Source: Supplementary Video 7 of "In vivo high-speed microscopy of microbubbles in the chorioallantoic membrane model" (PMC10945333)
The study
The authors grow duck embryos outside the shell, inject Definity microbubbles into a vein of the chorioallantoic membrane (CAM), apply a single 5 ms ultrasound pulse (about 1 MHz, 0.5-3.5 MPa), and film how the bubbles and the microvessels interact.

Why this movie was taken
The high-speed camera records only fractions of a second around the pulse, so a second, slower colour camera on the same microscope followed the same region for longer. This is a single-vessel-scale view (40x water-immersion objective) in transmitted brightfield light. There is no fluorescent marker or stain; the colours are those of the tissue and blood. It is one panel, a round field with dark corners. The camera ran at 60 frames/s and the movie covers a minute timescale. The pressure used, the exact time of the pulse within the file, the playback speed and the scale are not given, and no clock or scale bar is visible in the supplied frames.

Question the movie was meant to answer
What, if anything, happens to the vessel and its blood on a longer timescale after ultrasound with microbubbles?

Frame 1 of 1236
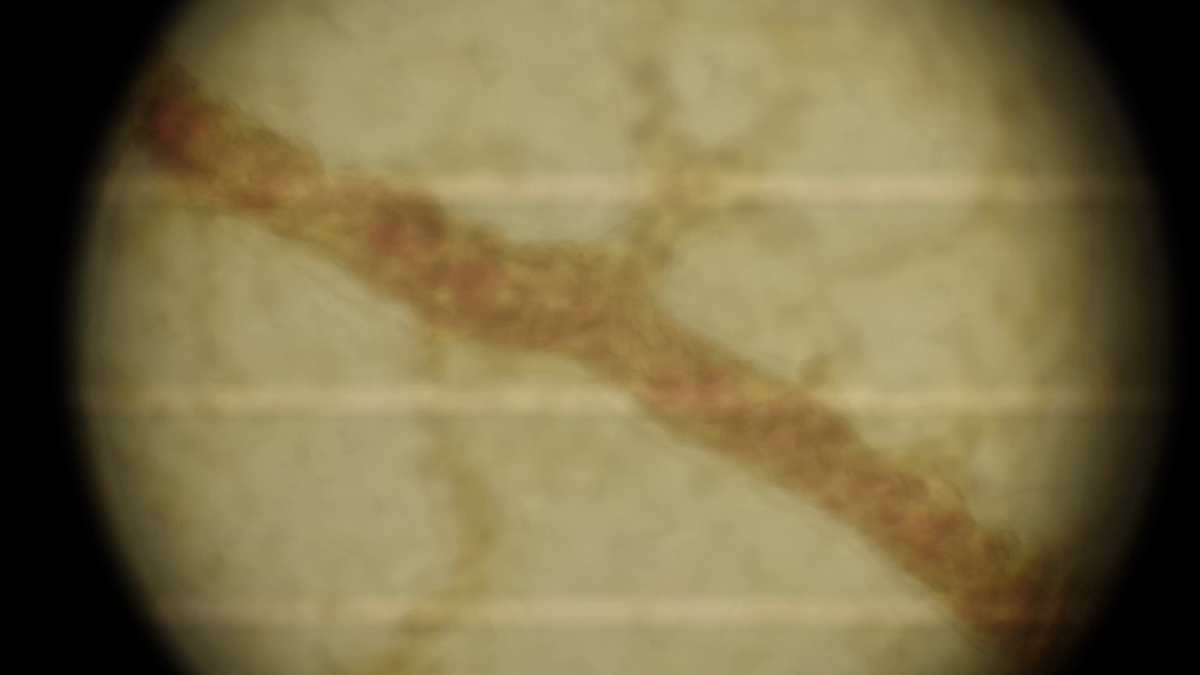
The duck embryo breathes through the chorioallantoic membrane, a thin sheet of epithelium and loose stroma whose vessels carry blood driven by the embryonic heart to and from a dense gas-exchange capillary bed. Here one microvessel crosses the field, joined by a thinner branch on one side, with a fainter small vessel running through the tissue on the other. Haemoglobin in the nucleated red cells absorbs light and supplies the contrast; the endothelium and its thin support are nearly transparent, although faint lines running alongside the vessel may be its outer wall or perivascular matrix.

Injected Definity bubbles, lipid-shelled gas about the size of blood cells or smaller, should circulate in this blood, though none can be identified here. In an ultrasound pulse they expand and collapse, and can push, pull or puncture the endothelium. The experiment asks whether this lasts as leakage, altered flow or clotting.

For now the vessel looks intact: red cells fill the lumen in a mottled column, its edge is continuous, and the adjacent stroma shows no pooled blood. The uneven density probably reflects varying red-cell packing. A single frame cannot reveal flow, its direction, or whether the vessel is an artery or vein, nor prove that the pulse has yet to come.

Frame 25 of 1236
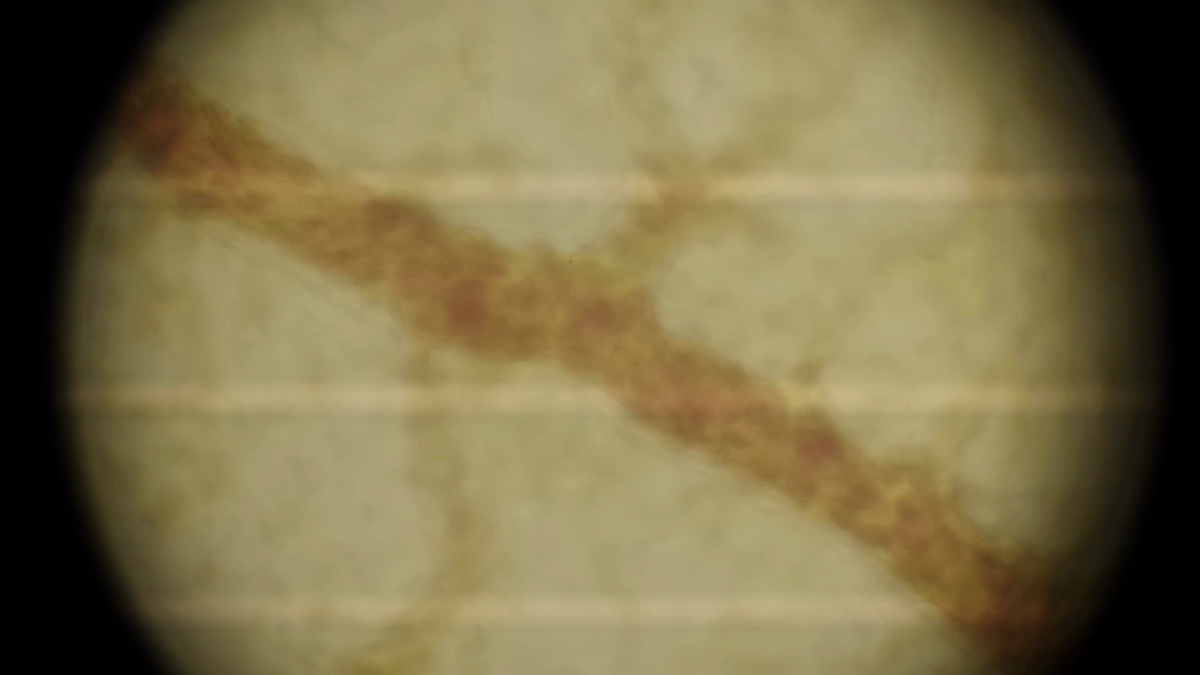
The blood is moving through this microvessel, and the circulation looks undisturbed so far. The red-cell texture in the lumen reorganises from one moment to the next while the vessel's outline and branch points hold their shape, apart from a slight shift of the whole tissue. Packed and sparse stretches replace one another too fast to follow any single group of cells, so the flow direction, and whether this is an artery or vein, stays open.

The side branch also carries blood: its junction is pale at first and later holds denser red cells. Such uneven filling is common in small vessels, where cells and plasma divide unequally at forks. One dense patch keeps reappearing just before the wider segment; the lumen is probably deeper there, or another vessel overlaps it, though adherent cells remain possible.

No leakage, narrowing or stalled column is visible, so nothing here indicates a pulse effect.

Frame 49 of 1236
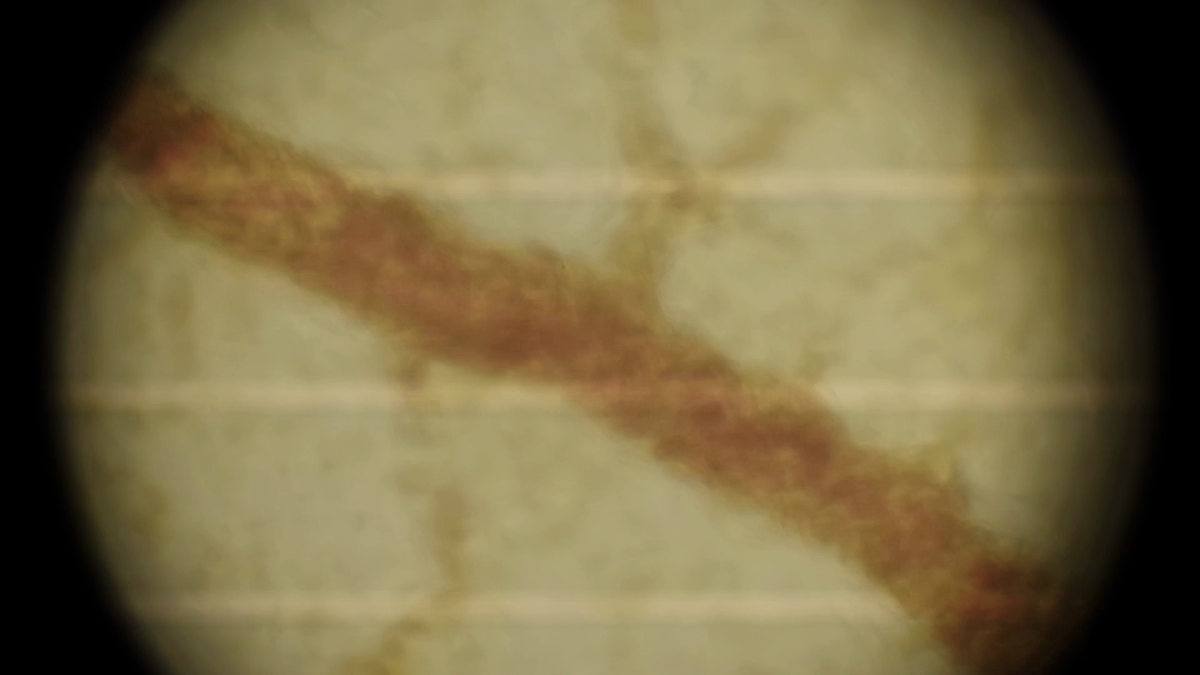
The vessel abruptly fills with more blood. Until the last few frames, red cells passed in the same loose, mottled column. Then, within about three frames (some 50 ms if playback is real-time), the column becomes about a third to a half wider and denser along its visible length, and the dip in its outline beside the branch nearly disappears. The edges stay smooth, so this looks like intravascular filling, not bleeding.

On the side away from the branch, the column now reaches close to the faint parallel lines, supporting their identity as vessel wall. My first note's "filled lumen" may therefore be wrong: a clear, plasma-rich margin could have lain there. The branch stem stays pale, so the extra cells are not obviously shared with it.

The tissue beside the vessel keeps its place and sharpness through the step, so refocusing or a movement of the embryo is unlikely. An ultrasound pulse that displaced blood or slowed outflow could do this; a pressure surge remains an alternative, and an ordinary heartbeat is less likely, since no similar widening appeared earlier. Persistence and flow must decide.

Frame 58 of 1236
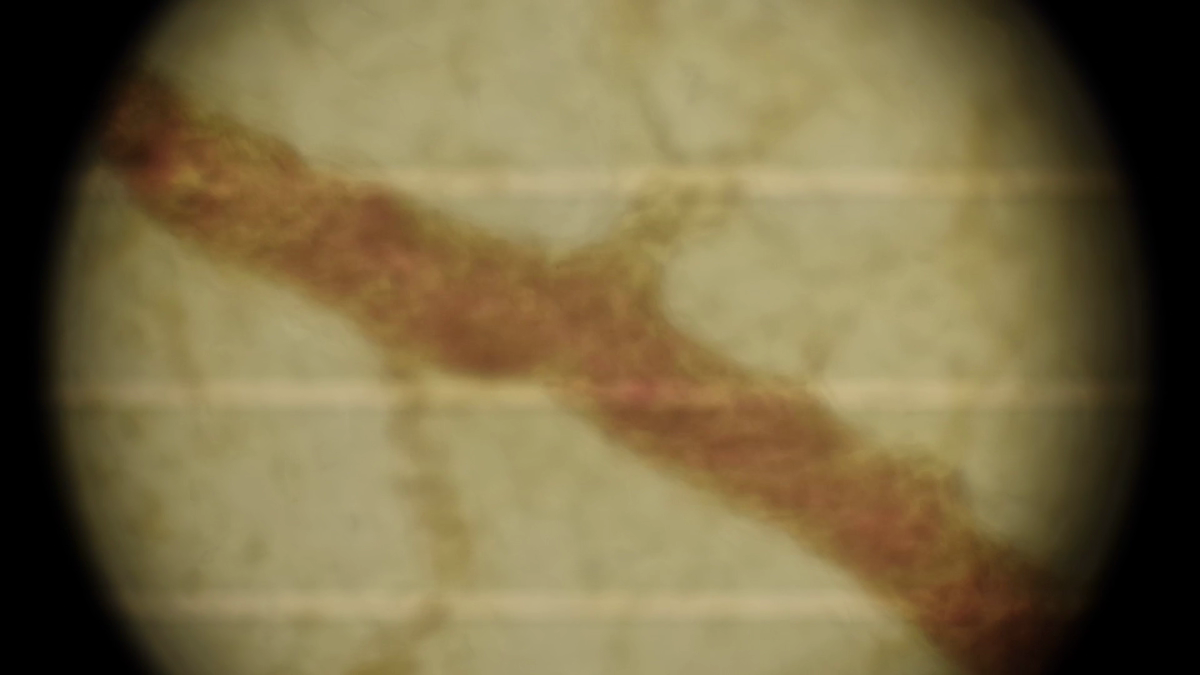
The vessel stays engorged, and its blood keeps moving. The broad, dense column has lasted through these nine frames (about 150 ms if playback is real-time), while its internal texture keeps changing, so red cells have not locked into a static plug. That makes a momentary wobble less likely, but the interval is too short to rule out a passing pressure surge.

The filling now reaches the side vessels. Red cells occupy the branch mouth as a widened funnel, correcting my suggestion that the branch did not share the extra cells. Its outer limbs have become paler, so cells may be draining inward, or trunk blood may be pushing into the mouth; flow direction is unresolved. Opposite, the small vessel changes from separated patches to a more continuous strand reaching the trunk, probably a connecting tributary or branch.

The outlines stay bounded, with no blood spreading into the stroma. Raised pressure or slowed outflow fits, but ultrasound remains unproven as the cause.

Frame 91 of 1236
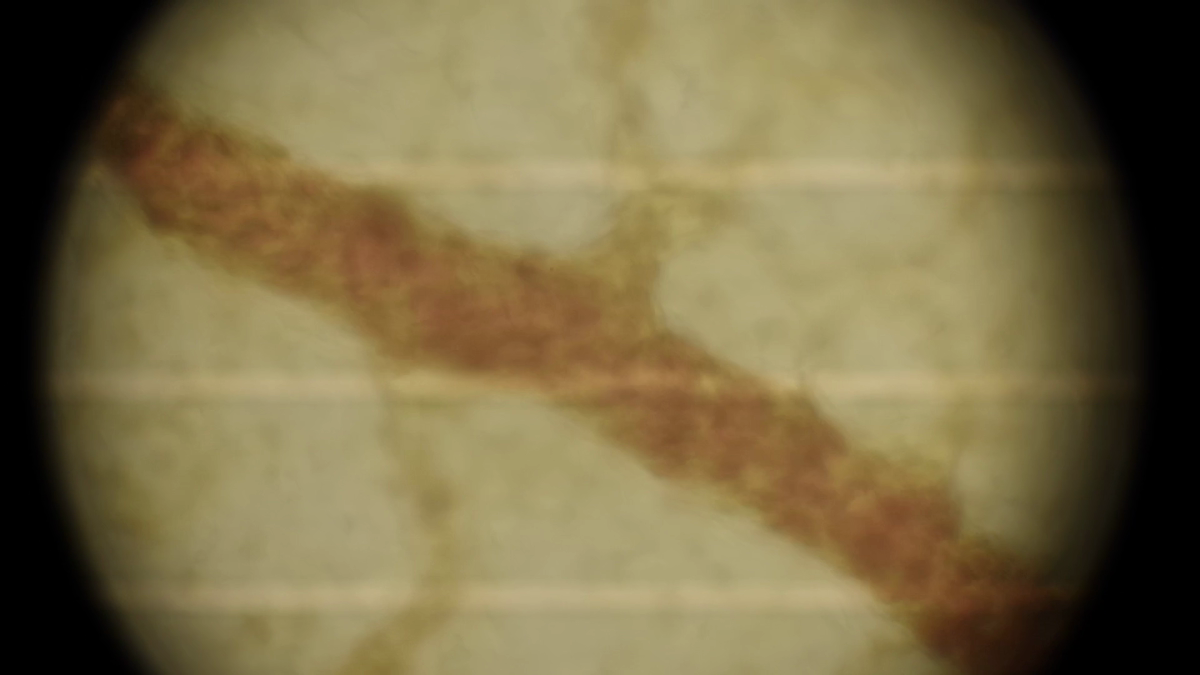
The vessel stays engorged, and its blood is now slow enough for its direction to emerge. Over these 33 frames (about half a second if playback is real-time), the mottled pattern moves from the far limb, where the opposite small vessel joins, through the branch junction and along the limb beyond it. By the end the pattern advances roughly seven to nine trunk widths per second and is still slowing; earlier movement was too fast to follow, so whether this direction is the original one stays open. The column has hardly narrowed, and the cells have neither clotted nor stalled.

Avian embryonic hearts typically beat several times a second, so the filling has probably outlasted a single beat. Engorgement with falling speed fits raised outflow resistance or a vessel that has lost tone.

The side vessels do not keep their filling. The branch mouth, a dense funnel before, is paler, while one outer limb carries a more continuous strand; opposite, the small vessel fades where it meets the trunk. Cells are probably passing unevenly through these forks. No blood pools in the stroma, so there is no sign of rupture; plasma leakage would be invisible.

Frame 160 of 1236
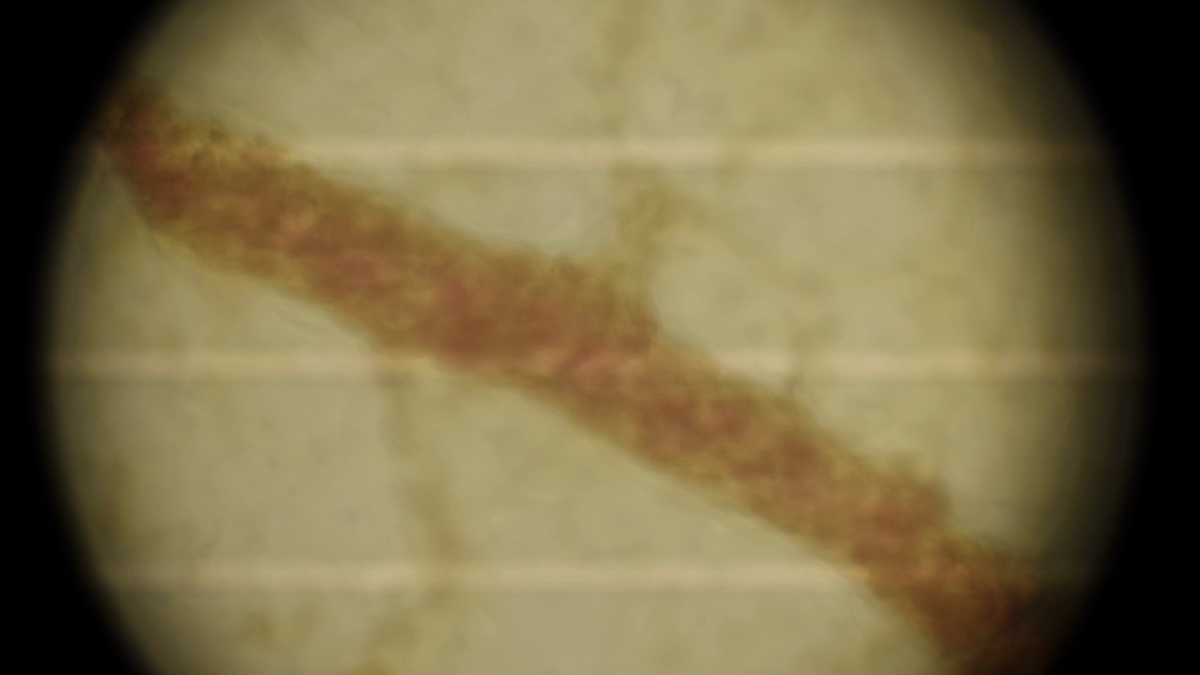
The vessel begins to narrow and its blood keeps slowing. Over this interval (about 1.2 seconds if playback is real-time), the column loses nearly a fifth of its width just upstream of the branch junction and about a seventh in the limb beyond. The tissue on the two sides draws together at the same time, so the wall is probably closing in, rather than cells merely leaving its margin. Flow still runs from the far limb through the junction, but the red-cell pattern now covers only about four to five trunk widths per second, some half of its earlier speed. Contraction of the wall, passive recoil as pressure falls, or both could narrow it.

The dense patch just before the wider segment fades into an even column, so it was a loose, shifting cluster of cells rather than a deeper lumen or an adherent clump.

The side vessels are losing cells: the branch's outer limbs and the opposite vessel end fainter. Along the far limb's outer stretch a thin dark line and a faint, pale blood tint begin to show at the column's edge away from the branch. They may be a shifted wall or the first escaped cells.

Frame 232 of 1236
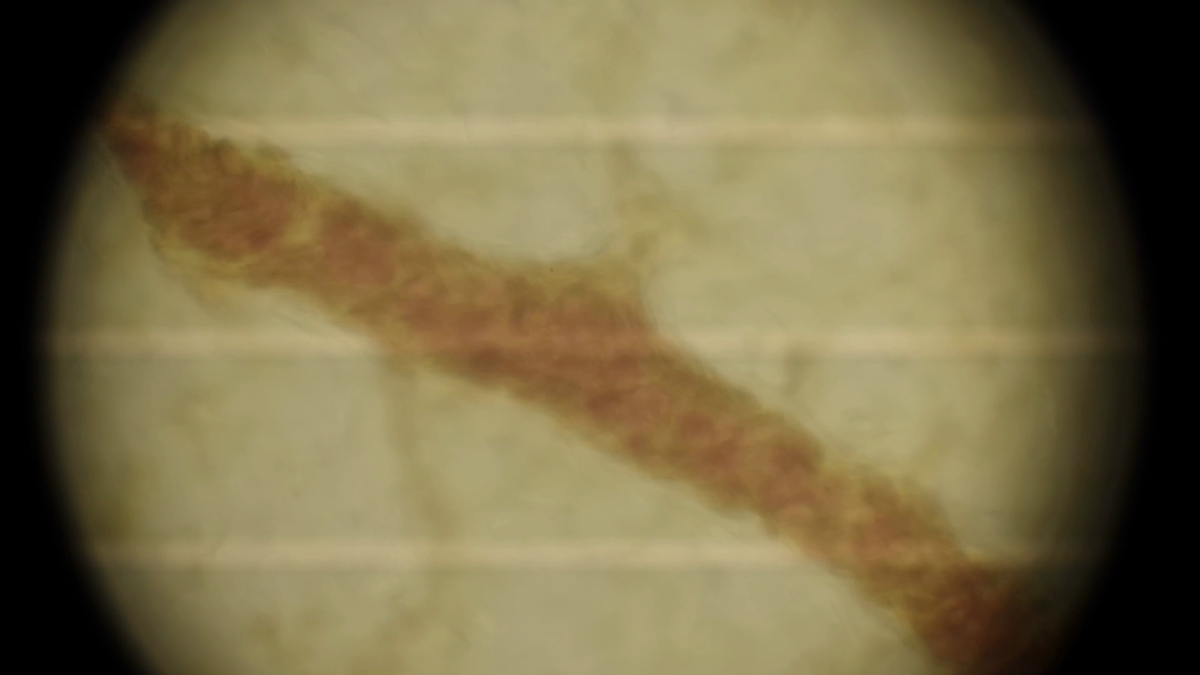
The vessel goes on narrowing while its blood travels in looser clusters. Over this interval (about 1.2 seconds if playback is real-time), the column upstream of the junction is down to about three quarters of its engorged width, the limb beyond is similar, and the tissue on both sides keeps moving in toward the trunk. Red cells still stream from the far limb through the junction and on past the short twig, at about four trunk widths per second or slightly less. Slower movement blurs the cells less, which helps their texture sharpen, and low shear generally lets red cells cluster, leaving scalloped margins and paler, plasma-rich gaps.

A pale, blood-tinted patch develops beside the far limb, on the side away from the branch and bordered by a thin dark line. It darkens over the interval and does not move off with the stream, which fits a small escape of red cells into the tissue around the vessel; filling of a side-vessel stump or a shifted wall could look alike.

The side vessels continue to fade, so less blood, or fewer cells, is reaching them. The moving clusters argue against an established clot.

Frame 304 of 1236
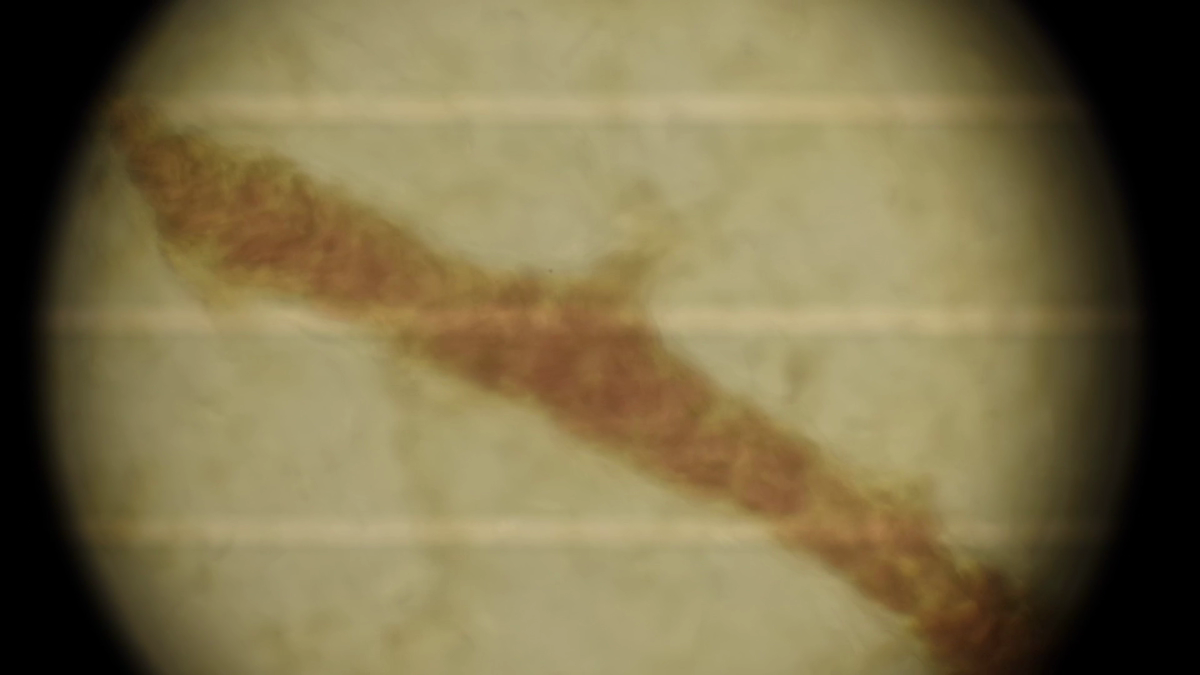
The vessel narrows further, most strongly toward its ends, while the junction stays wide. Over this interval (just over a second if playback is real-time), the far limb's outer stretch begins to taper and the trunk just upstream of the junction falls to about two thirds of its engorged width. The flanking tissue is still being drawn in, so the wall is probably constricting; cells withdrawing from an unchanged wall would not pull tissue with them.

The dense groups keep moving in one direction, from the far limb through the junction into the limb beyond, at about three and a half trunk widths per second in the limbs and more slowly in the wide junction, as expected where a stream broadens. A loose stretch opens just beyond the branch and is followed by denser blood from the junction.

The pale blood-tinted patch beside the far limb darkens slightly more and stays put, favouring a small, contained hemorrhage, with a side-vessel stump as the alternative. The branch's outer limbs and the opposite vessel stay sparse, consistent with reduced flow. No fixed clot interrupts the moving pattern.

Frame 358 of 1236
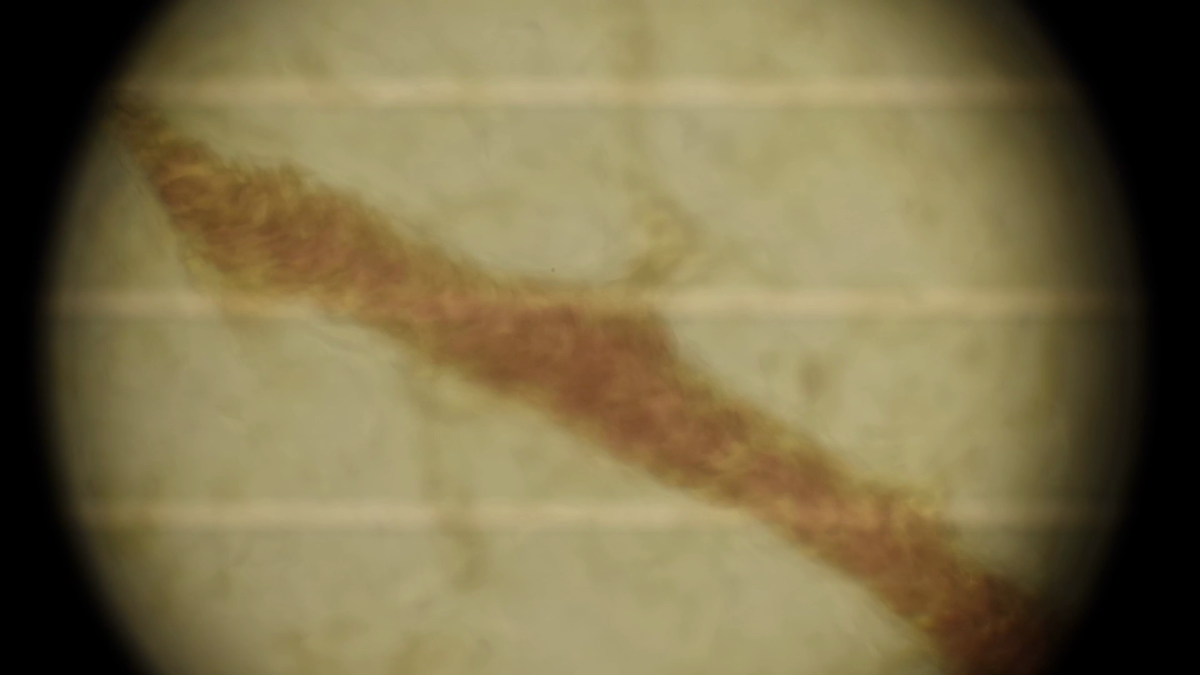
The constriction becomes local. Over this interval (under a second if playback is real-time), the trunk just upstream of the junction and the outer stretch of the far limb become narrower than they were before the sudden filling, while the junction and the middle of the far limb stay wide and the limb beyond hardly changes. Passive emptying should return the vessel to its starting size; going below it at two sites favours contraction of the wall there. In other tissue, tumour vessels in a skinfold chamber often constrict or dilate within 30 seconds of ultrasound with microbubbles [PMC9800738].

Red cells keep streaming from the far limb through the junction at about three trunk widths per second, and the thin stretch beyond the junction refills as denser blood arrives. Fine streaks in the far limb are probably oval cells seen partly edge-on, resolvable now that they move more slowly. The junction is densest, yet cells pass through it, so it is crowding where the stream slows, not a clot.

The branch stem empties at its base. The tinted patch beside the far limb persists without enlarging much, as a small contained hemorrhage would.

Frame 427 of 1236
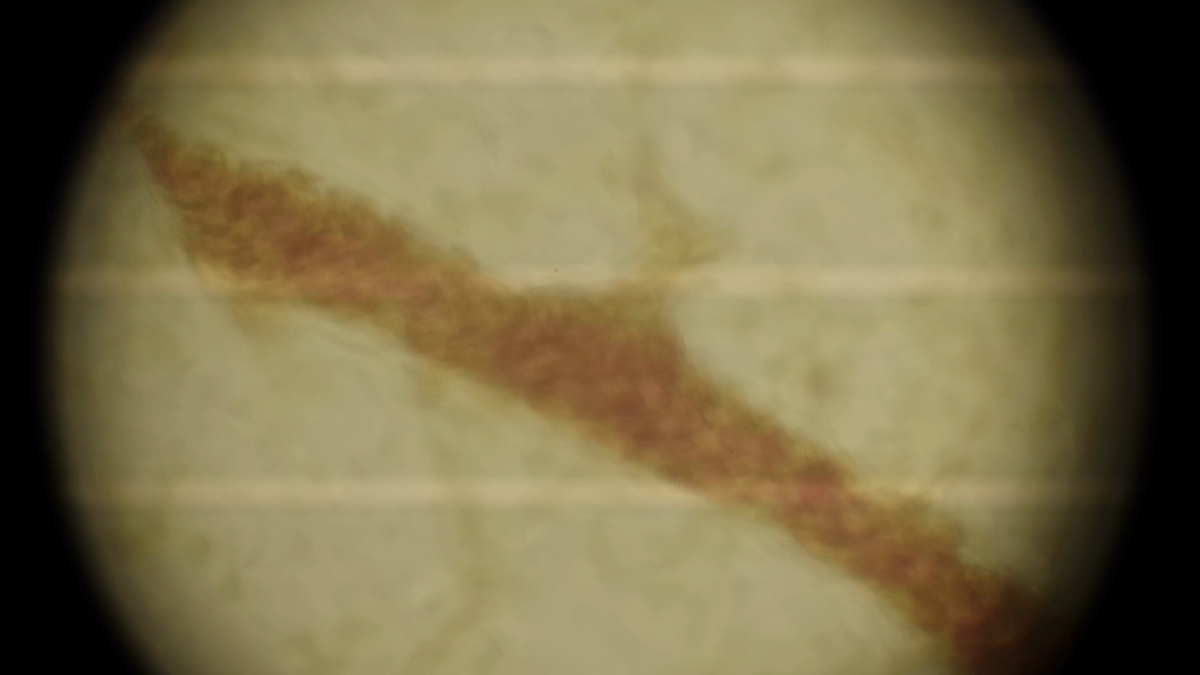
The trunk is still perfused in one direction, but its blood slows and its outer far limb keeps closing. Over this interval (just over a second if playback is real-time), that outer stretch falls to about half its engorged width and tapers visibly; the trunk upstream of the junction narrows only a little more, and the tissue beside it has largely stopped moving in. Red-cell clusters pass from the far limb through the junction and into the limb beyond at about two and a half trunk widths per second, so the clumps and pale gaps there are a travelling pattern, not repeated filling and emptying.

A tight inlet upstream would slow the stream in just this way, although a fall in driving pressure could add to it.

The branch stem regains a thin, dilute connection to the trunk, then pales again. The junction's dense cells become confined to its core, leaving a cell-poor margin beside the branch mouth, probably plasma-rich blood at the fork, since neighbouring streams mix poorly in slow laminar flow. The opposite vessel stays faint. The tinted patch beside the far limb keeps its place and density, so any escape of red cells there is not visibly growing.

